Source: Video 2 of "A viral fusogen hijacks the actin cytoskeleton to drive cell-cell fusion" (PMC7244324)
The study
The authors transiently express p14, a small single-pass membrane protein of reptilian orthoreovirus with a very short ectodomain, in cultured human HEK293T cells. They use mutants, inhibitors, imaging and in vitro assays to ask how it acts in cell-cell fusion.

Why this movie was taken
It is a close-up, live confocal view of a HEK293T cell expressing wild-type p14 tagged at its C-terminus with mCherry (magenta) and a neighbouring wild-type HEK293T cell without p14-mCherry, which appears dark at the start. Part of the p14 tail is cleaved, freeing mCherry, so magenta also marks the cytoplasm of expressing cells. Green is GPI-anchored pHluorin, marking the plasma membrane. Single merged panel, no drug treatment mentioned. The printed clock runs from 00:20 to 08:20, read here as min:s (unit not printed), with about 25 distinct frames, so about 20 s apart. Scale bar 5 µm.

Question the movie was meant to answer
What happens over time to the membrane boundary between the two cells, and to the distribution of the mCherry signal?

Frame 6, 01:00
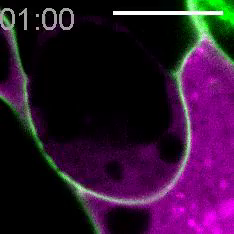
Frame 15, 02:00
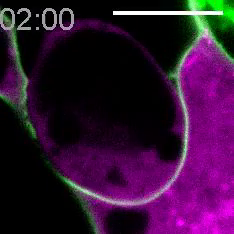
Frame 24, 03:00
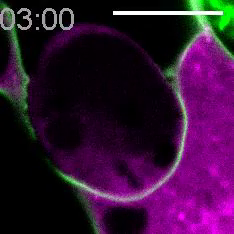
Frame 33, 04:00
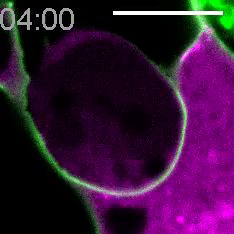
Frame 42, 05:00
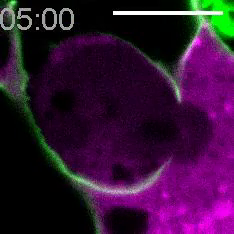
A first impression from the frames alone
After the first transfer, neighbour cytosol appears to stall or dim while the oval fills, as if the first pore had closed or nearly closed. Seen: cytosolic mCherry rises by 01:00-01:20, then shows no further clear rise and looks slightly dimmer and patchier by 04:00, while mCherry in the probable nucleus keeps increasing. The pHluorin boundary remains unbroken. Established: a wide-open cytosolic connection would normally replenish a small soluble protein. Inference: a fixed amount of mCherry may be redistributing from cytosol into nucleus, which would mean a transient, resealed or very restricted first pore and a separate later opening. Shrinkage of the profile, focus shift and bleaching could also lower the cytosolic signal.

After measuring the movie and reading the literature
First opening between fusing cells may stall
In the one cell fusion filmed, red protein entered the neighbouring cell for about a minute, then the neighbour's lower cytoplasm dimmed by a fifth to a third over about 160 seconds while its nucleus filled, and it brightened again only after the boundary visibly opened, which may mean the first opening had narrowed or shut.

What cannot be tested comes first: this is one event in one plane, with no bleaching recovery, no volumes, no conductance and no second fusion movie. Whether the first pore closed is therefore inference.

What is seen is solid. mCherry enters the dark neighbour from about 40 s, well before the boundary breaks. The lower cytosol peaks at 80-100 s and then dims by 21-30% in three measures until 260 s. It brightens again only after the boundary opens at 280 s. All 20 shifted regions agree, though they overlap. Meanwhile the oval, most likely the nucleus, fills steadily. The membrane line is unbroken until it thins at 260 s.

The case for a throttled connection rests on two things. The donor falls during the first transfer, stays level during the plateau and falls again at the breach, which also rules out bleaching as the main cause. And a simple model needs almost no supply during the plateau, while the same model does detect supply after the breach.

The case against is substantial. The summed signal in the neighbour's section rises during the plateau; whether this is real entry depends on how much signal the black level hides. Nuclear filling does not quicken when the wall opens. The fitted supply after a wide breach is itself several times slower than at the start, so it does not report pore size cleanly. The far cap of cytosol does not dim, and the side near the donor stays brighter until about 200 s. The section shrinks about 16% and the edge between nucleus and cytosol blurs, so changing geometry could make much of the dip.

I put restriction or closure at about 50%, geometry at about 35%, and simple equilibrium with an open pore at about 10%. Narrow and closed cannot be separated.

The paper shows this very event as mixing at 0 s and pore expansion at 240 s, so the delay is already in print; it plots nothing between, and only suggests that actin may block pore closure. The nearest paper I opened separates p14 pore formation from expansion and cites reversible pores in yeast mating. What remains is a single-event time course hinting at a stalled first pore: ordinary in kind, unproven in cause.

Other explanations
1. Changing section or cell shape (about 0.35). For: section shrinks 16%; the sharp cytosol/nucleus edge blurs; mid-region brightens as the bottom dims; far cap does not dim; bottom membrane band widens 5.1-5.6 to 5.6-5.8 px. Against: donor texture and right-membrane width steady; nucleolar spots sharpen; the rebound follows the breach.

2. Open pore with soluble mCherry already near equilibrium by 100 s, part of the donor signal being membrane-bound p14 (about 0.1). For: final neighbour cytosol (81-90) is close to the 100 s value (75-88); both membrane-bound and freed tag exist (blots with the GFP tag). Explains the end of the rise, not the later fall.

3. Bleaching (below 0.03). Donor flat while nucleus rises.

4. Display clipping. Hides early nuclear filling and makes totals uncertain; cannot by itself make mid-range cytosol fall while the donor is flat.

5. Exchange, resealing or reopening outside the plane: not testable.

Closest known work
PMC2646142 (Top et al. 2009; opened): nearest. It separates p14 'stable pore formation' from later expansion by calcein transfer and flow cytometry, and its Discussion says yeast mating pores 'open quickly and reversibly, followed by slow expansion', citing Nolan et al. 2006. Same: two-stage fusion; reversible pores in another system. Differs: endpoint assay, p14 pores called stable, no single-event time course.

PMC7244324 (source; opened): same event, two time points after which nothing is plotted.

Nolan et al. 2006: known only through that citation (search a check did not return it; guessed id failed).

PMC4893671, PMC5404929 (abstracts only): flickering or resealing SNARE pores, not cell-cell fusion. PMC4464655 (abstract only): p15 pore formation.

Left as new: one p14 event in which the neighbour's cytosol dims, its nucleus fills and the donor is level between first mixing and visible opening.

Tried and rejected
Bleaching: rejected, donor flat 100-260 s. Left cell process as bleaching reference: brightens, not usable. Section total as conserved mass: result depends on the unknown black offset (rising with 0-15, flat with 30-45). Near-to-far gradient as a sign of entry: against closure, but confounded. Step in nuclear filling at the breach: looked for, none. Nuclear acceleration as proof of defocus: a constant-rate model with a hidden offset fits without it. First pore position: no gap found before 280 s. An earlier estimate of a tenfold drop in pore size was dropped, because the fitted supply is also low when the wall is wide open.

